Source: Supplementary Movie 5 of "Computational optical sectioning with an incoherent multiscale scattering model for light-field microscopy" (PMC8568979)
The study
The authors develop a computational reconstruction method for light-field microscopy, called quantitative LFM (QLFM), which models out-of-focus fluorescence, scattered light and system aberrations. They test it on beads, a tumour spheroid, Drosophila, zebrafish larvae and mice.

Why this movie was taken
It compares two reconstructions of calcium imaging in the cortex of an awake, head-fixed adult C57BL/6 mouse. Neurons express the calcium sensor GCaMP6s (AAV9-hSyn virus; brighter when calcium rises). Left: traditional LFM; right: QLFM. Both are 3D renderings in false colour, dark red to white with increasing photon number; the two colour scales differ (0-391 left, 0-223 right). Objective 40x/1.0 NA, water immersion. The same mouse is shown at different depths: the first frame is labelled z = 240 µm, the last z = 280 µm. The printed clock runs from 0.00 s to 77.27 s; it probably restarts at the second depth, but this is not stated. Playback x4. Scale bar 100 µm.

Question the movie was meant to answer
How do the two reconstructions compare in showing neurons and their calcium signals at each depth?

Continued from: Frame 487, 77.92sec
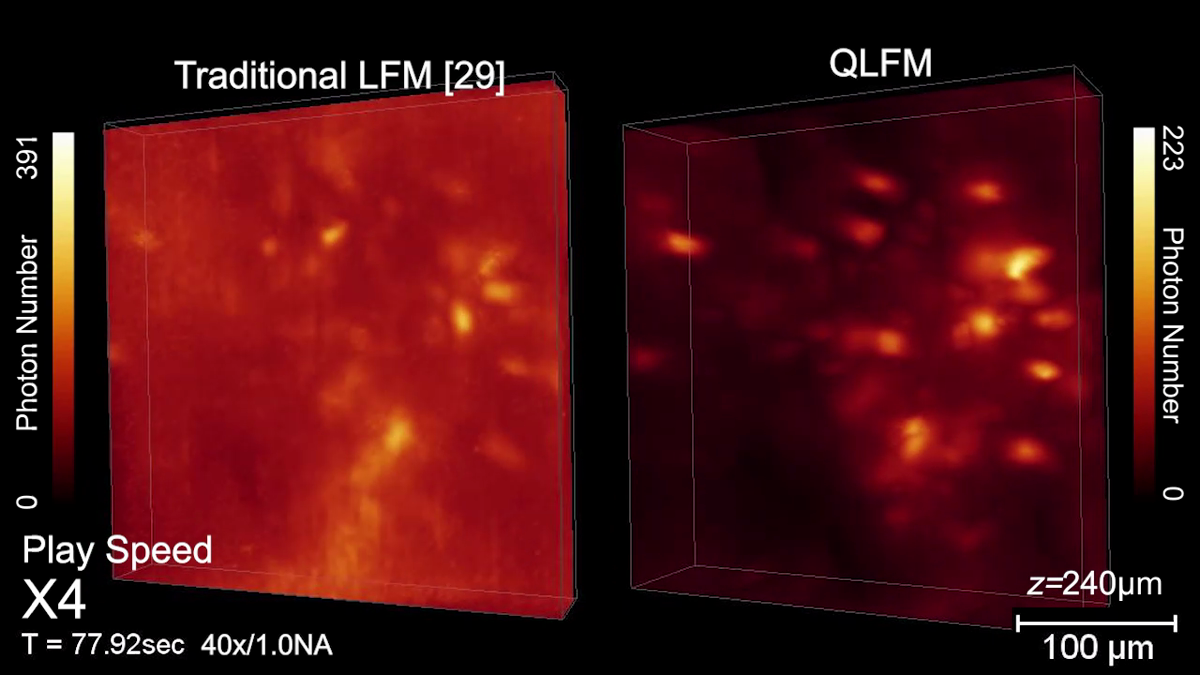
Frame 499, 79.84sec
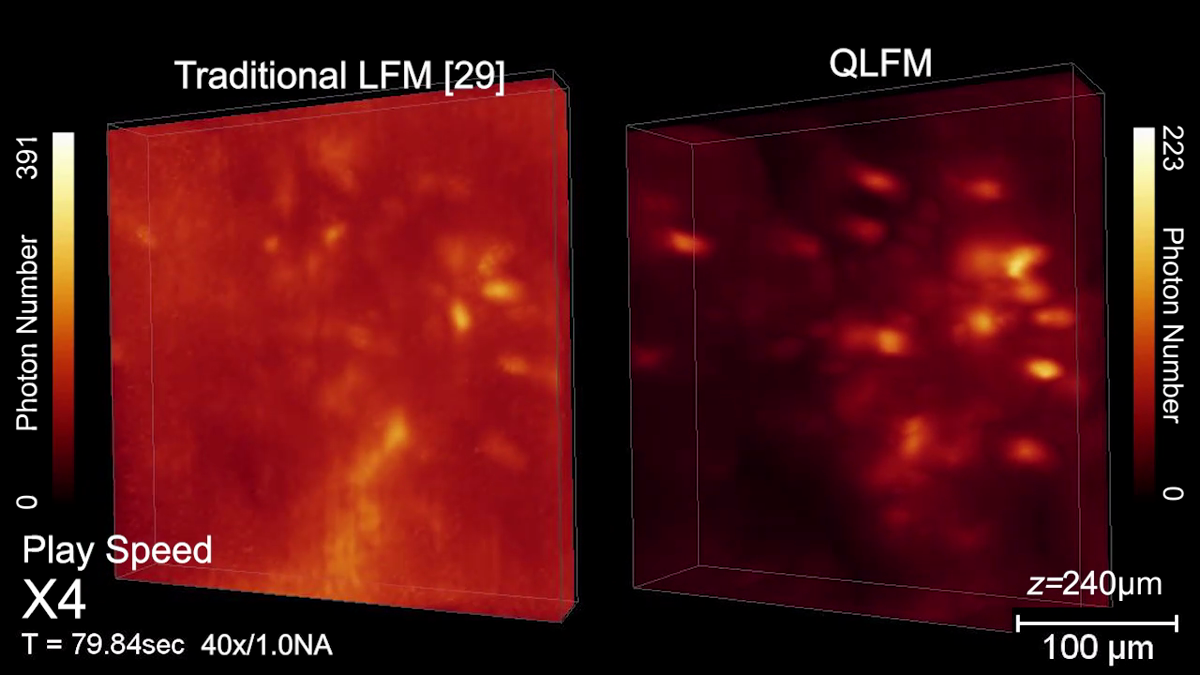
One neuron at the cluster's edge, below the upper patch, starts a new calcium transient while most recently active cells begin to recover. QLFM shows this compact soma, the brightest of the group that fired near 62 s, rise within about a third of a second by 79.2 s to roughly three quarters of the scale. So quick a rise fits a short burst of spikes whose calcium has not yet been cleared; traditional LFM shows a modest brightening in a streak near the same place. The two neurons outside the cluster and the upper end of the elongated structure mostly dim in QLFM, consistent with slow calcium clearance. The upper patch stays bright with only slight loss, so its cells may still be firing or have just stopped.

Traditional LFM's haze dips near 78.5 s and then strengthens through 79.8 s, and the band below the elongated structure's upper end weakens and returns with it, although QLFM's sources there stay faint. The band therefore probably mixes local activity with neuropil or out-of-focus light, and small axial movement could contribute to its change.

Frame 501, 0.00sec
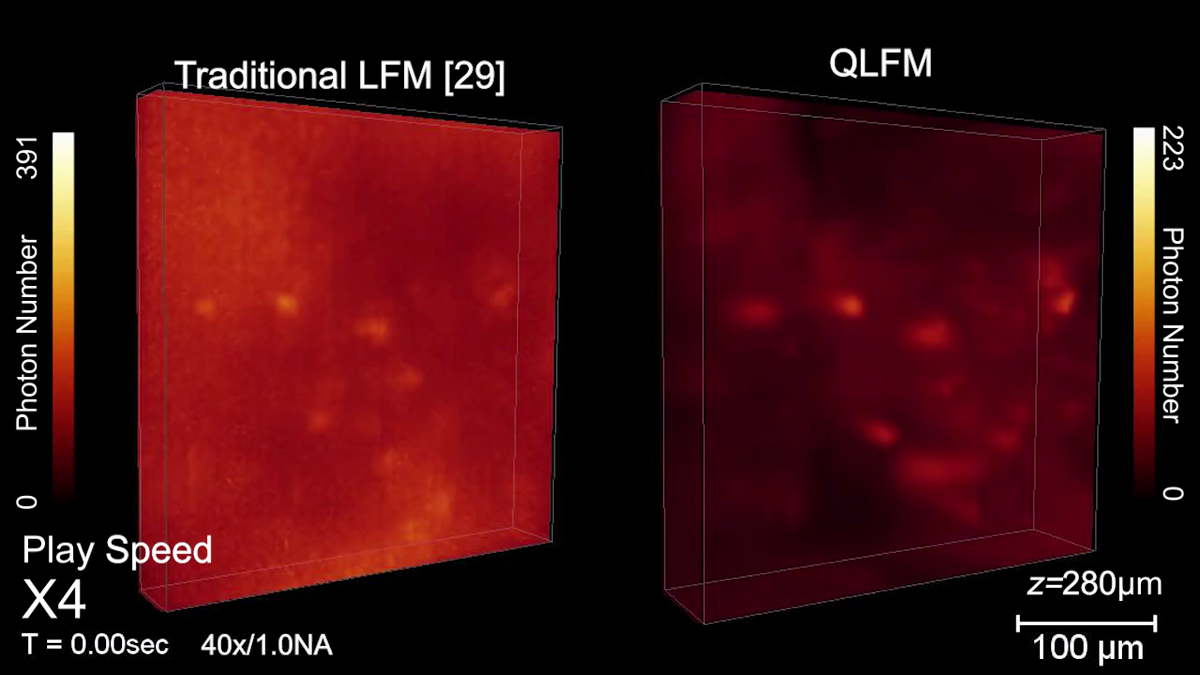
A second recording has begun, focused 40 µm deeper, so the sudden loss of the bright cluster is a change of recording and depth, not neurons clearing calcium over one frame. At 280 µm the imaged cells are probably still in layer 2/3 or near its lower border, depending on the cortical area. The dark, vessel-like gaps and some sources, such as the steady one near the middle of the field, lie where similar features lay before. The lateral field is therefore the same, and because each rendered slab is some tens of micrometres thick, the two volumes may overlap and share cells.

Few neurons here are strongly fluorescent. QLFM shows roughly ten compact sources, probably somata, led by one near the field's edge and one nearer the middle, and none reaches the ceiling of the unchanged scale. This could mean little firing at this moment, weaker expression, or more light lost to scattering along the longer path.

Traditional LFM detects several of the same cells, but only faintly above the glow from neuropil and scattered light. A broad source low in QLFM could be several touching somata or a process. As before, only brightness changes will separate firing from resting fluorescence.

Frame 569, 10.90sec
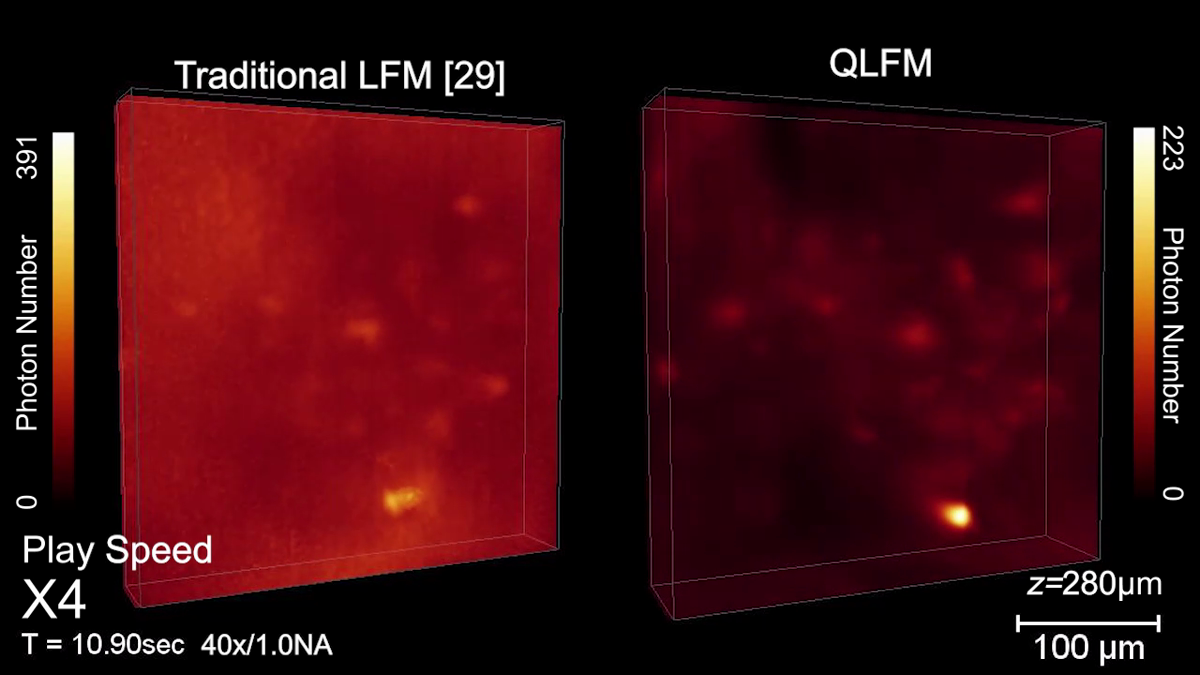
Neurons at this depth are firing too, and one soma low in the field comes to dominate. QLFM shows it rising in three separate jumps, near 1.3, 4.5 and 7.7 s, losing some light between them, and reaching the colour ceiling by 8.3 s; at 10.9 s it is only slightly dimmer. This staircase suggests repeated bursts adding calcium before the previous load has cleared. It also shows that scattering or weak expression does not keep every cell here dim, so low activity probably explains part of the quiet start. Traditional LFM renders this cell as a wider, two-lobed patch, which could include a neighbour or blurred light.

Other neurons keep separate timing. The two initial leaders dim, so part of their light was raised calcium. The broad source fades within about a second as the nearby soma rises. Two cells on the opposite side of the field from that soma light up between about 3 and 4 s, as traditional LFM's haze strengthens, and one of them brightens again near 6.4 s; a further soma dims and recovers by 9 s. The haze then falls while the low soma stays near its peak. Such staggered changes are difficult to explain by movement alone.

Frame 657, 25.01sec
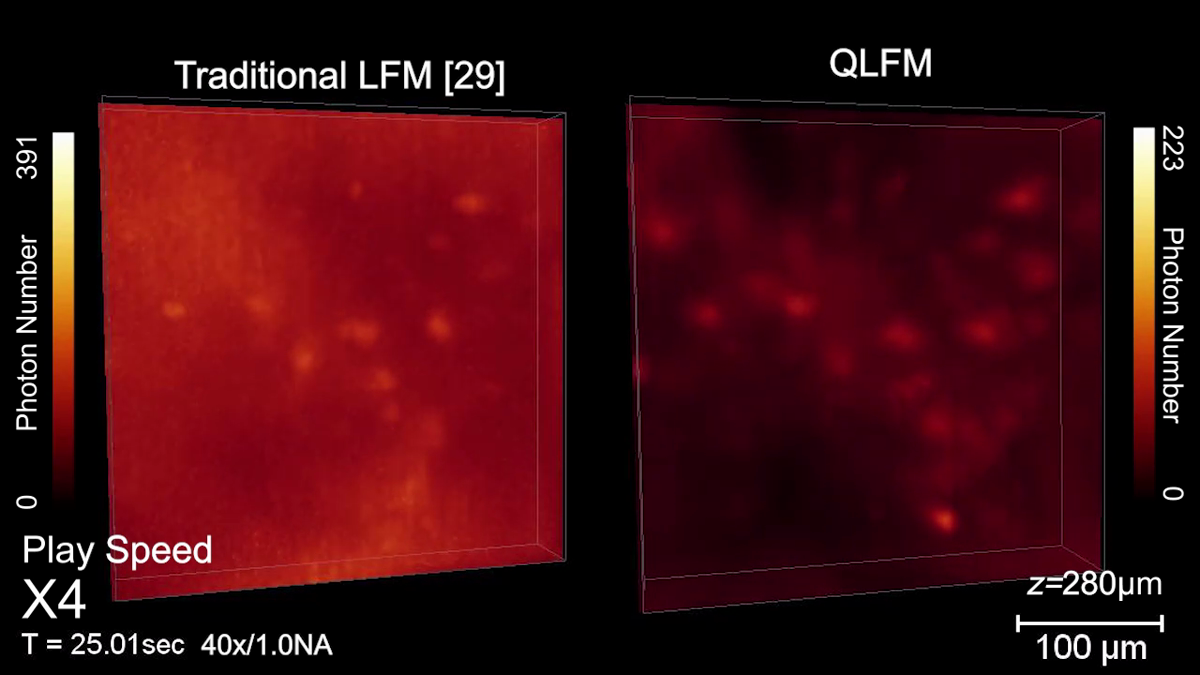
Activity spreads from one dominant neuron to several scattered cells. In QLFM the low soma leaves the ceiling and dims smoothly, taking about 10 s to lose half its signal. Virally expressed GCaMP6s in awake mouse cortex has shown half-decays near 2 s, slowed partly by the sensor buffering calcium [PMC4177405], so this cell may have kept firing at a falling rate, its calcium may have been strongly buffered, or both. By 25 s it is still distinct in QLFM, but lost in a diffuse band in traditional LFM.

By 13.5 s a soma across the field, another toward the opposite edge, and sources above the low soma have all brightened. The haze in traditional LFM rises too, so shared input with neuropil activity is possible, as is movement. The first soma peaks near 14 s and fades slowly, consistent with calcium clearance, while the second dims by 18 s and recovers by 21 s, suggesting renewed firing.

Later transients are staggered: a central soma lights up by 19.2 s, a soma near the far upper corner flares within a second by 20 s in both reconstructions, and a small upper source peaks briefly near 22.5 s. The central and the small upper ones are plain in traditional LFM but fainter in QLFM, whereas a soma near the far edge is clear by 25 s only in QLFM.

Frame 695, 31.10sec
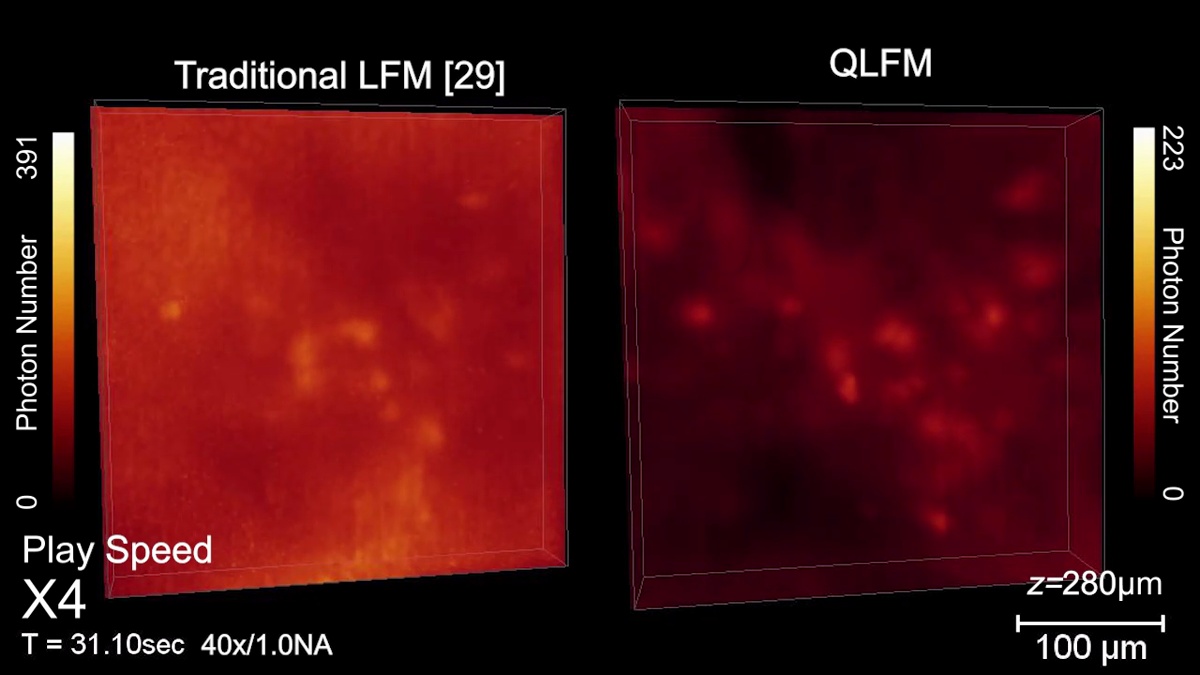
A short broad rise passes, with one neuron firing clearly within it, and then activity moves to a pair of neighbours near the middle of the field. Traditional LFM's haze climbs to a peak near 26.5 s; the soma on the left side, already faintly lit, brightens within about a second by 26.9 s. It stays near its peak to about 28.2 s while the haze falls back, then loses light by 31.1 s. This fast rise and slower fall fits a burst followed by calcium clearance. Its onset coincides with the haze, so shared input may have triggered it, but its persistence shows local calcium rather than a general brightening. A soma near the left edge brightens briefly around 26 s, and a central soma nearby gains a little.

By about 29.5 s a central source flares, probably the central soma that lit near 19 s, and by 30.8 s another lights up just below it. QLFM separates the two, with the lower now brighter, whereas traditional LFM merges them into an elongated patch that could pass for one process. They are probably two neurons active in succession, though a soma and its dendrite remain possible. The haze strengthens again over these seconds and the tissue shifts by about 2 µm near 30 s, so movement accompanies this second rise and may contribute to it.

Meanwhile the low soma dims further.

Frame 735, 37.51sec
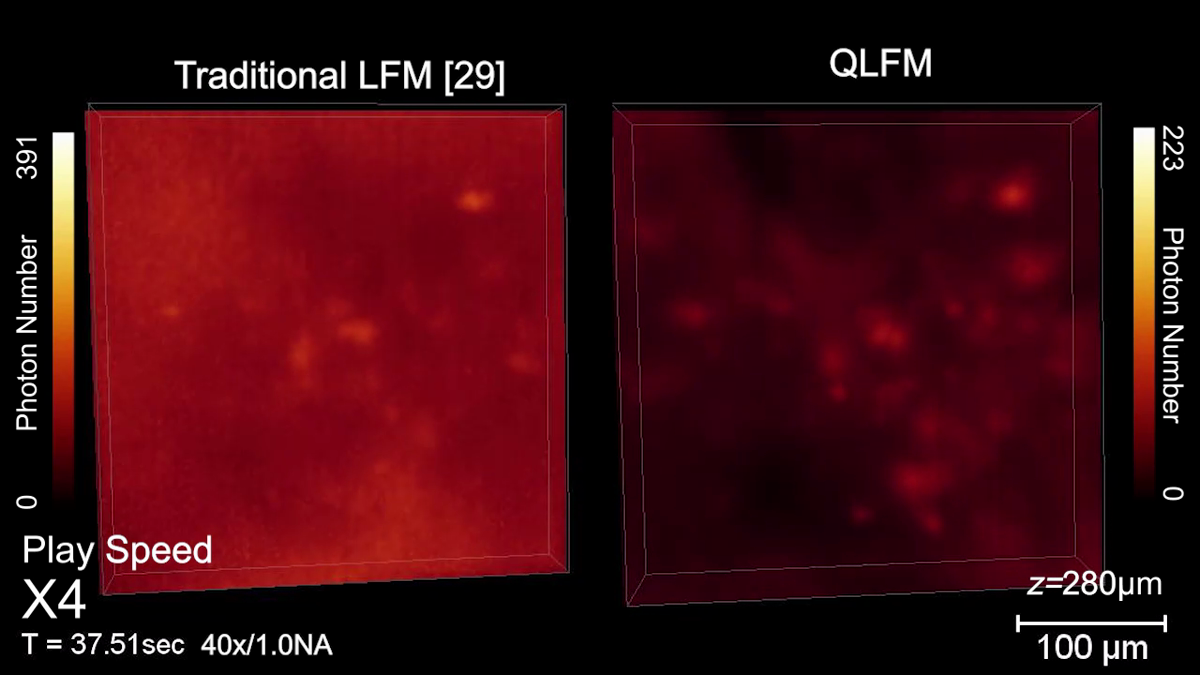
Broad activity subsides while single neurons fire against it. Traditional LFM's haze peaks near 32 s and falls through 37.5 s as many sources dim, consistent with neuropil and somata clearing calcium together, though axial movement could contribute. Because the haze has risen and fallen before, bleaching alone is an unlikely cause.

Against that decline, a soma near the far upper corner, dim at 34.3 s, flares within about a second in both reconstructions and is only slightly dimmer by 37.5 s, probably after a burst of spikes. Just above the low soma, another source brightens between 33 and 35 s in QLFM and then fades gradually, while a small neighbour appears by 33.4 s. Traditional LFM shows this activity as a weak spot in a diffuse band.

In the central pair, the lower source loses most of its light, while the upper partly recovers by 37.5 s. Their diverging brightness favours two neurons over a soma and its dendrite.

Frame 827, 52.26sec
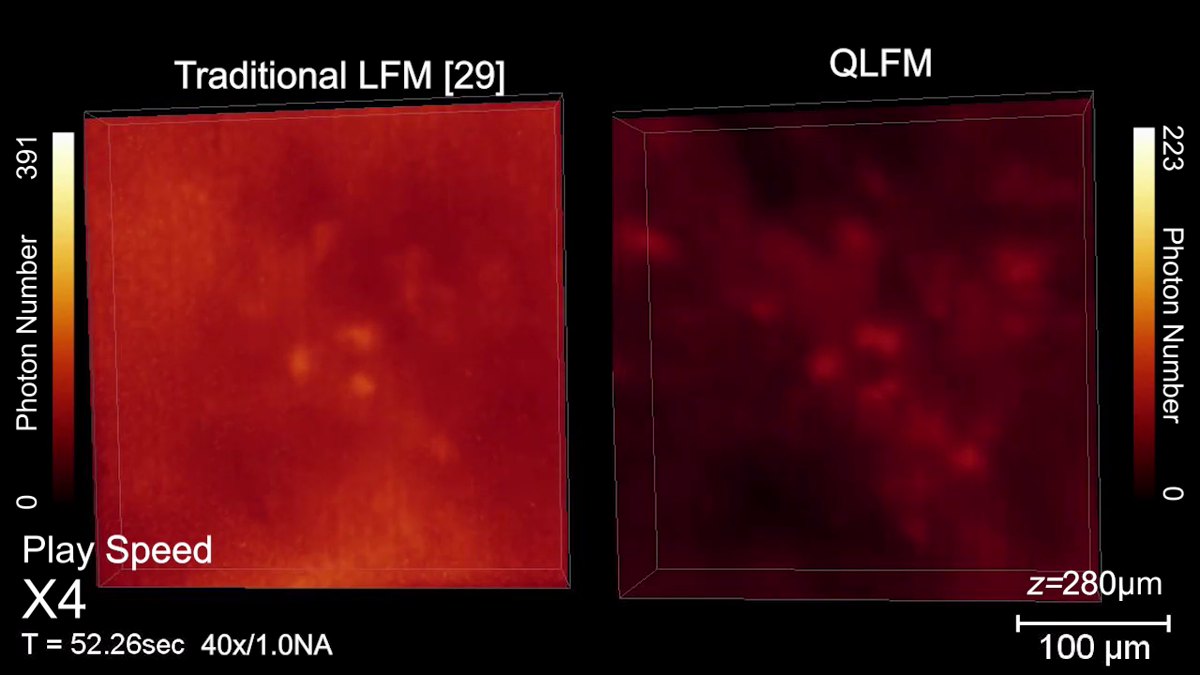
The upper cell of the pair that flared in succession near 30 s now fires strongly while most others clear calcium, and a new, broader rise begins at the end. In QLFM this soma brightens in steps, near 38.8, 43 and 44.6 s, and then dims over about seven seconds in both reconstructions. The steps suggest successive bursts, and they come while traditional LFM's haze is low or falling, so movement or shared brightening is an unlikely cause. Its lower partner stays comparatively dim, further favouring two neurons over a soma and its dendrite. The far upper corner soma fades by 44.9 s, as do the sources around the low soma more slowly.

Other transients are staggered. A soma near the left edge lights up by 46.5 s, staying clear only in QLFM, and an upper soma appears by 49 s, then fades as a source just below it rises.

Between about 51 and 52.3 s that lower source, another soma toward the low group, and a source beneath the steady central soma brighten in quick succession, and the haze strengthens sharply. Shared input including neuropil could explain this, though axial movement remains possible. The steady central soma gains only a little, so it and the source beneath it are probably separate neurons.

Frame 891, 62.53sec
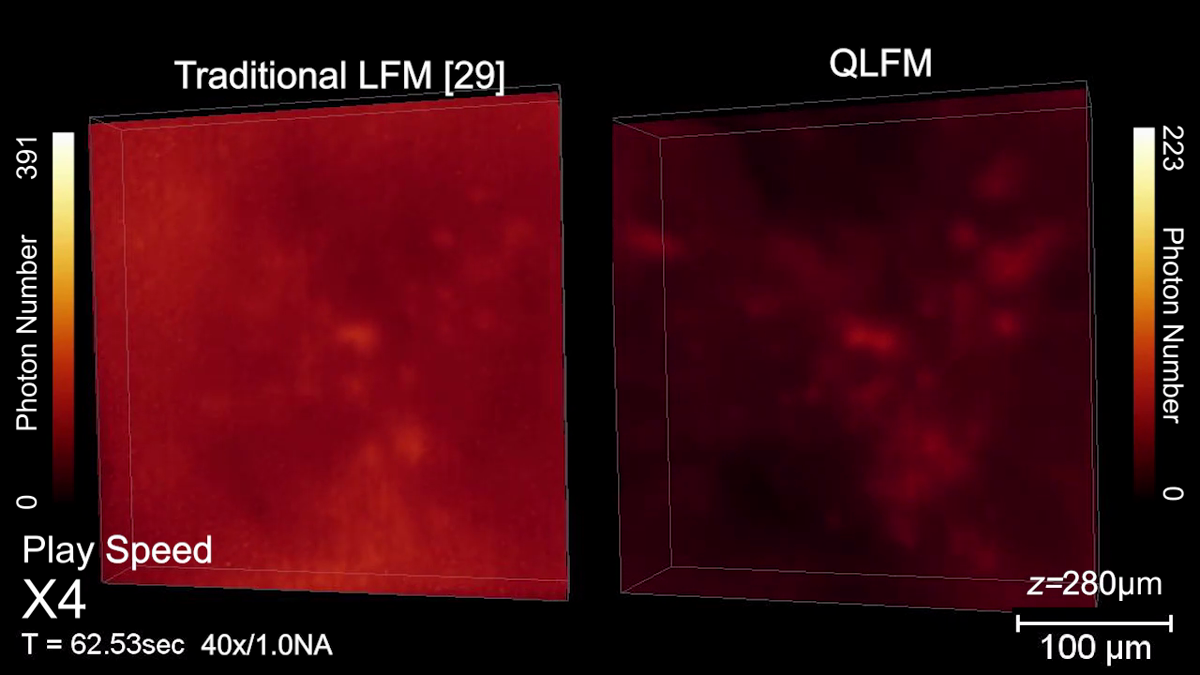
The broader rise peaks and breaks up into transients in separate neurons. Near 53 to 54 s traditional LFM's haze is strongest, and a soma toward the low group and another in the far upper corner, at the position of the one that flared near 35 s, light up. By 55.8 s the haze has dropped while both somata stay visible, so their signal is not just shared neuropil light or a general brightening from axial movement.

Firing then appears at scattered sites. In QLFM a soma below the corner cell brightens in two steps, near 53 and 55 s, stays bright to about 57.4 s and then fades. The left-edge soma flares by 57 s, and a source between the corner cell and the centre appears by 59 s. Traditional LFM shows the last two briefly, but barely shows the first.

The source beneath the steady central soma fades over several seconds, consistent with calcium clearance, as does the cell that fired near 45 s. The central soma itself stays visible, probably through continued firing or high resting fluorescence, which again favours separate neurons.

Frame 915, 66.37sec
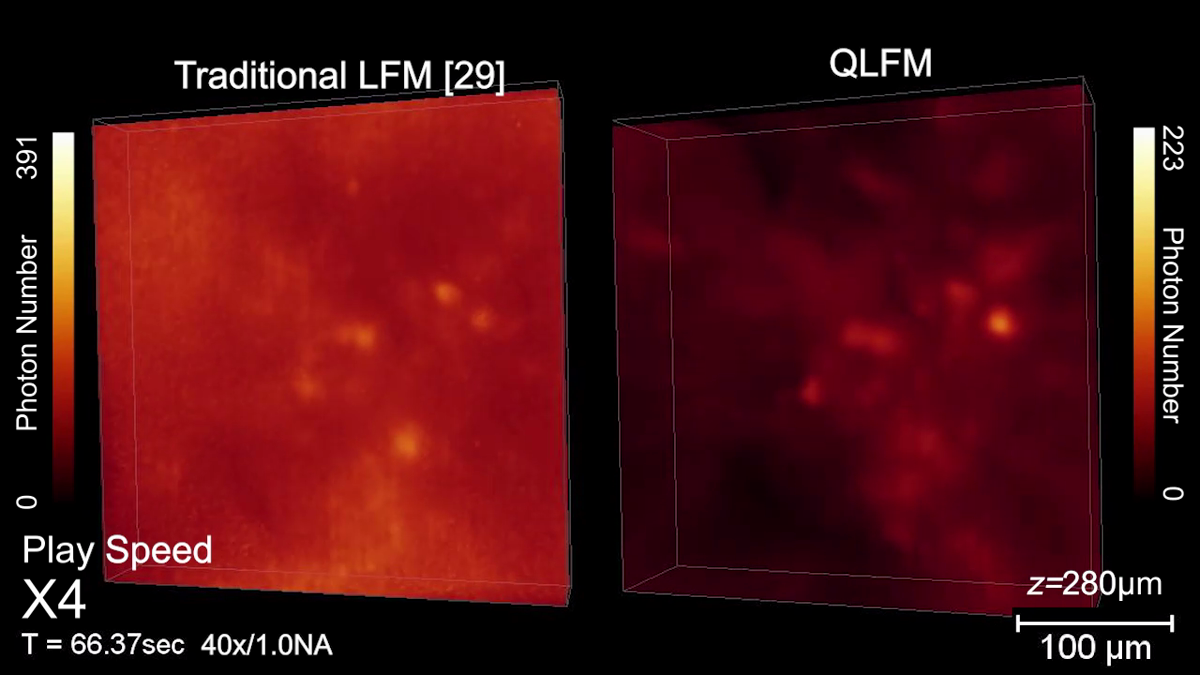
One neuron fires on its own, then a broader rise recruits several others. The soma below the corner cell, at the position of the one that flared around 55 s, brightens within about 0.6 s by 63.2 s. Traditional LFM's haze dips near 64.5 s while QLFM shows this cell staying bright, so its signal is local. A second step near 65.5 s supports renewed spiking, and the cell is still bright at 66.4 s.

By 65.1 s a small source appears near the upper edge. Between 65.7 and 66.4 s a soma beside the bright one and another low in the centre switch on together as the haze strengthens sharply. The latter may be the lower cell of the pair that flared near 31 s, firing again. Shared input reaching somata and neuropil would fit, though axial movement could contribute. The left-edge soma fades over the interval, consistent with calcium clearance and against a uniform brightening. Traditional LFM also shows the soma toward the low group brightening strongly, but QLFM shows only a modest, diffuse rise there, so part of that gain may be out-of-focus or scattered light.

